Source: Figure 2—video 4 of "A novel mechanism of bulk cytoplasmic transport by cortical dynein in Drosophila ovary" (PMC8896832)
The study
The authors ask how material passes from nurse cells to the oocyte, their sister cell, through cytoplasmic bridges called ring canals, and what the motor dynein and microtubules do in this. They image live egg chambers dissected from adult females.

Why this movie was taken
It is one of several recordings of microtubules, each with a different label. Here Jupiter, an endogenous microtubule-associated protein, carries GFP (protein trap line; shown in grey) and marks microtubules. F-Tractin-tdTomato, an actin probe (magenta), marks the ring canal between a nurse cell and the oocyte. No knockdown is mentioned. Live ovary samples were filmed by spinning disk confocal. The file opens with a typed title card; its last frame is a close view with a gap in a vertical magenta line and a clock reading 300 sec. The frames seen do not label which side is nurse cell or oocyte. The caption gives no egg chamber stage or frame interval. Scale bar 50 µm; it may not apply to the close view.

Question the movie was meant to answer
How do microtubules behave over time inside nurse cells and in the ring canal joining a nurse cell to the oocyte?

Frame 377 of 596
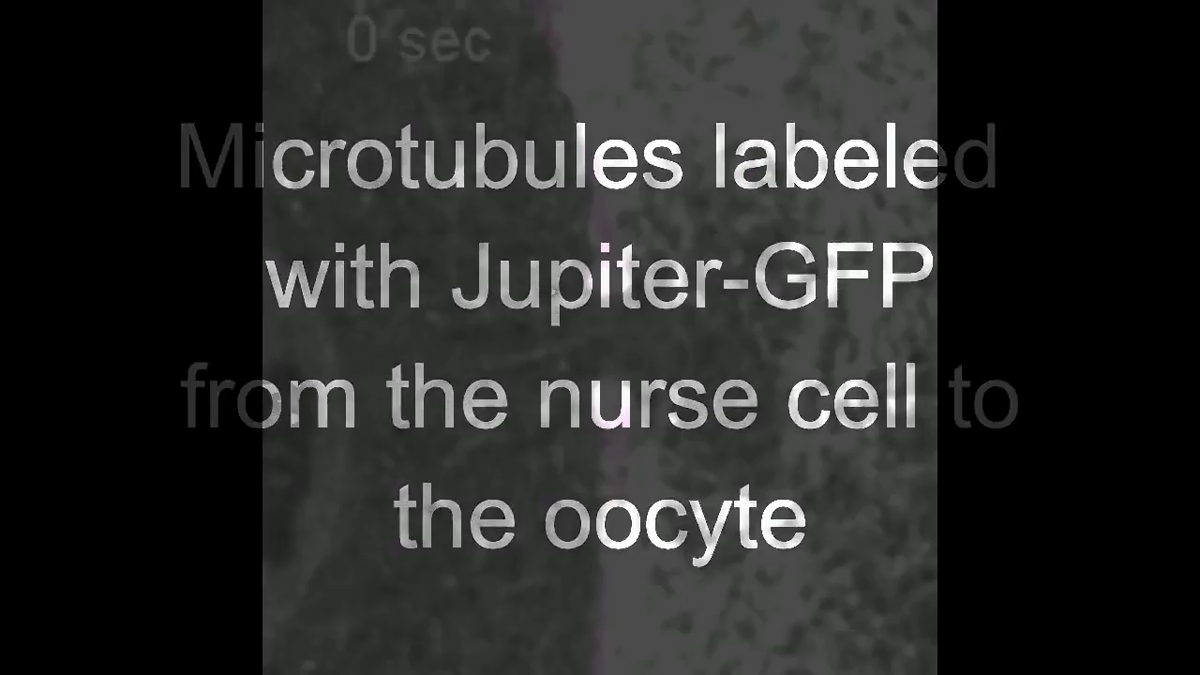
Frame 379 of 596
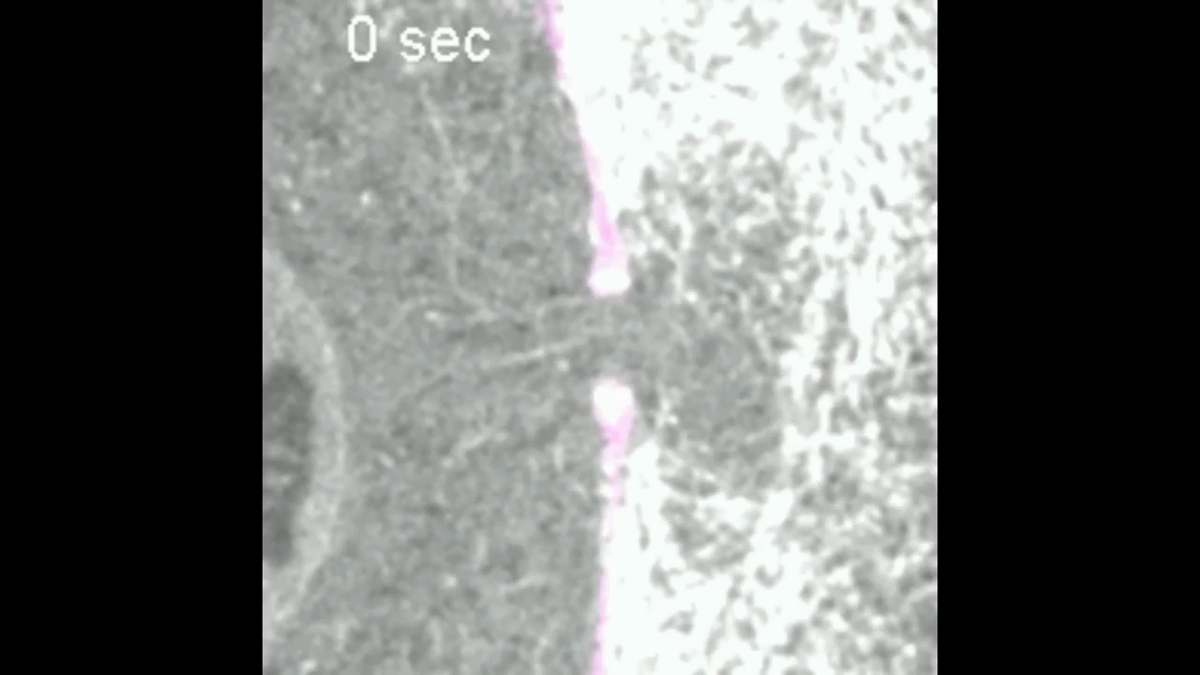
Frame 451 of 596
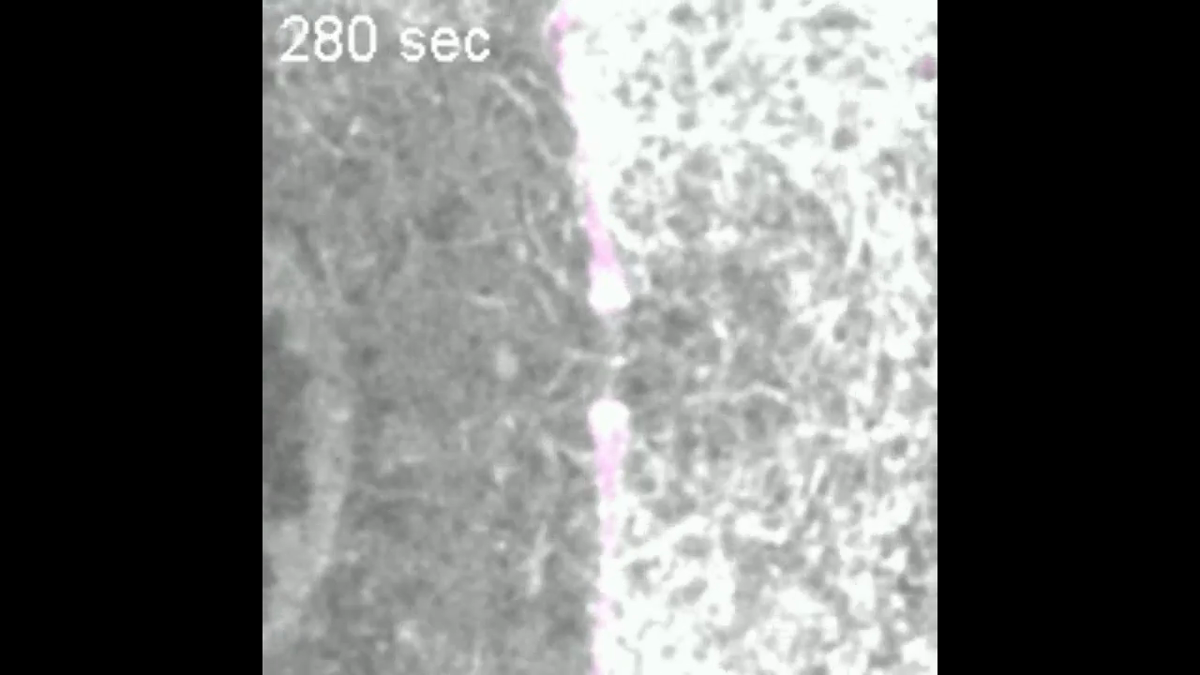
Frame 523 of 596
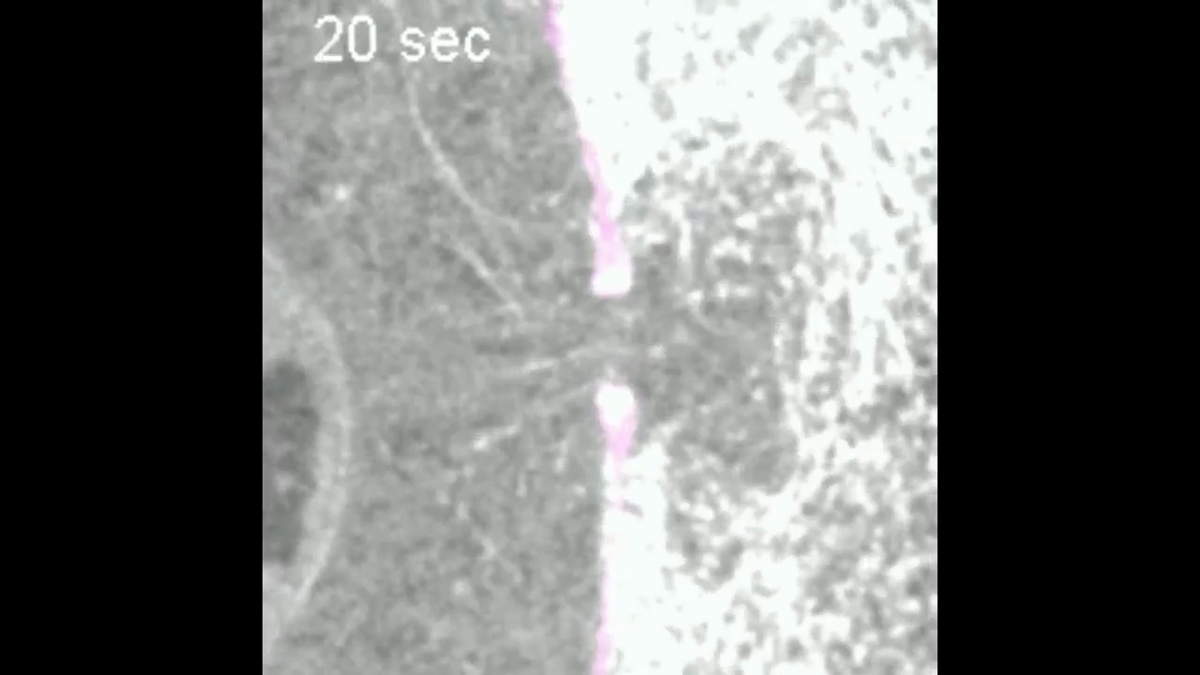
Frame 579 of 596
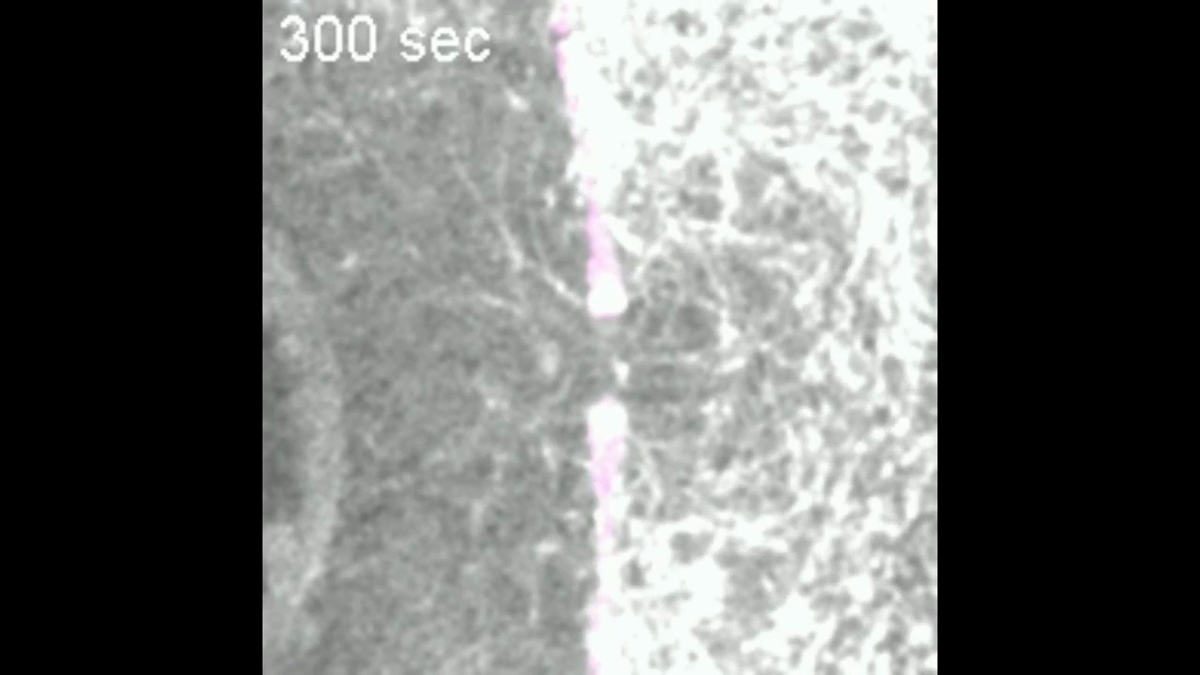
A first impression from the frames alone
Thick bundles at the canal rim linger while the middle streams. Frames: a long bundle reaches one rim by about 50 sec and is still there at 110 and 135 sec, creeping only slightly, while texture in mid-opening moves at about 100 nm/s. A second bundle slants to the opposite rim near 100-110 sec. Inference: wall drag, tethering to rim actin, or motors pulling in the other direction could hold them. The fast core and slow edge resemble pipe flow, but persistent bundles also suggest attachment. A stationary edge bundle could also act as a track or as an anchor from which motors push the moving core.

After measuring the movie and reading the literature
Slow microtubule bundles beside a fast central stream
Beside a bridge feeding one fly egg, two microtubule bundles at the rim barely moved while the middle streamed past, but nearby places without bundles were also slow, so the bundles need not be tied to the rim.

No test here marks, cuts or releases a bundle, so why the bundles are slow remains untested. What follows is 2 bundles at 1 canal in 1 egg chamber.

Nurse cells feed the fly oocyte through ring canals, and the source paper shows microtubules and cytoplasm moving through them together. The first reader saw thick bundles lingering at the rim while the middle streamed.

That is partly right. The close view is one five-minute clip looped three times. The upper bundle sweeps sideways onto the rim by 50 s, and something remains there until about 160 s. It creeps toward the canal at 20-39 nm/s and may be successive filaments: contrast nearly halves around 105 s, then a new blunt tail appears. The lower bundle carries a knot that hardly moves, 0.17 um in 75 s.

The centre is generally faster: one blob at 76 nm/s and pooled correlation at 116-148 nm/s on axis near the canal, 63 at rim height and 0-11 in 11 of 11 windows beyond. Yet one filament inside the opening trailed at 31 nm/s.

Are the bundles slow because they are held? With both absent, their places still read near zero, as does a bundle-free area. Pair by pair this is noisier: slower than the axis in 8, 7 and 7 of 10 pairs, while the axis reading itself is unstable. Imposed motion of 53 nm/s or more was always recovered over the real background, so near-zero means roughly below 21 nm/s, unless a stronger fixed pattern is present.

The likeliest account is therefore a stream with slow margins here. Two other movies measured agree weakly: a second Jupiter canal and inert particles. My particle speeds are much lower than the paper's average, and its Fig 3D' shows fast tracks along nurse-cell boundaries, so nearness to a boundary alone cannot explain slowness. A bent microtubule lingers at the rim in 1 of 4 other movies; the control in Fig 2 video 6 shows only brief ones.

Holding remains possible for the lower knot. Stationary actin/Golgi spikes sit beside the lingering microtubule in the second canal, and ring-canal actin baskets are published. No actin signal lies along the bundles in this movie.

The source reports central speeds but, in what I read, no edge-to-centre profile and no rim bundles. The paper most likely to bear on tethering, on Short stop at these canals, could not be read, so novelty is uncertain.

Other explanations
1. Tethering to rim actin or a linker (about 20% for A, 35-40% for the B knot). For: B knot static; in Fig 3 video 2 F-Tractin/Golgi spikes stay on the rim's nurse-cell side near the lingering microtubule (1 canal); ring-canal actin baskets, asymmetric at the nurse cell-oocyte border, are published. Against: no magenta along A or B (low display gain); A creeps; bundle-free neighbours are equally slow.
2. Motors holding or pulling in opposition (about 10%). For: cortical dynein in the nurse cell. Against: no backward motion seen. Polarity unknown, so not excluded.
3. Successive filaments in one path (about 50% that it lengthens A's apparent 110 s life). For: contrast dip, split, new tail. Against: smooth tail track 90-140 s.
4. Actin bleed-through (under 5%): no red excess.
5. Loop or duplicate frames: rejected.
6. Correlation pinned by static background: weakened by a check, not eliminated.

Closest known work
PMC8896832 (source, opened): same canals, label and movie, central speed. Left as new: the edge-to-centre difference at this canal and the two slow rim bundles.
PMC12915960 (2026, opened by keyword passages): ring-canal attached actin arrays or baskets, present by stage 6-7, asymmetric at nurse cell-oocyte borders and said to assist directional flow and sort vesicles. It is fixed-tissue actin in the passages read; no microtubule motion at rims.
PMC8355207 (Lu et al. 2021, 'Gatekeeper function for Short stop at the ring canals'): attempted, not in the open collection. By its title the likeliest prior account of an actin-microtubule linker at these canals; unread, so novelty is uncertain. Nicolas et al. 2009 (PMC2613086), Golgi units, actin and microtubules at ring canals: cited there, not opened.
PMC5688094: search opening only.

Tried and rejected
Straight-line kymographs with median subtraction were hard to read and replaced by ridge-following and endpoint tracks. Correlation with only spatial background removal was repeated with a running temporal median and synthetic shifts. Windows inside the opening correlate poorly in some periods and are not used. On-axis readings for 50-240 s are unstable (about 137-327 nm/s, r 0.18-0.32, some near the search limit); pooled values are quoted instead. Earlier B readings without the bundle are also unstable (B knot window 116 nm/s at 0-45 s, r 0.33, bootstrap -422 to 138). GEM central speed (25-33 nm/s) is far below the paper's mean of about 190 nm/s in the whole chamber, so my GEM values may be underestimates; they assume about 5 s per frame. Failed scripts: degenerate fit after the quoted tracks printed (20), 21, 40; rerun as 22, 23, 41.

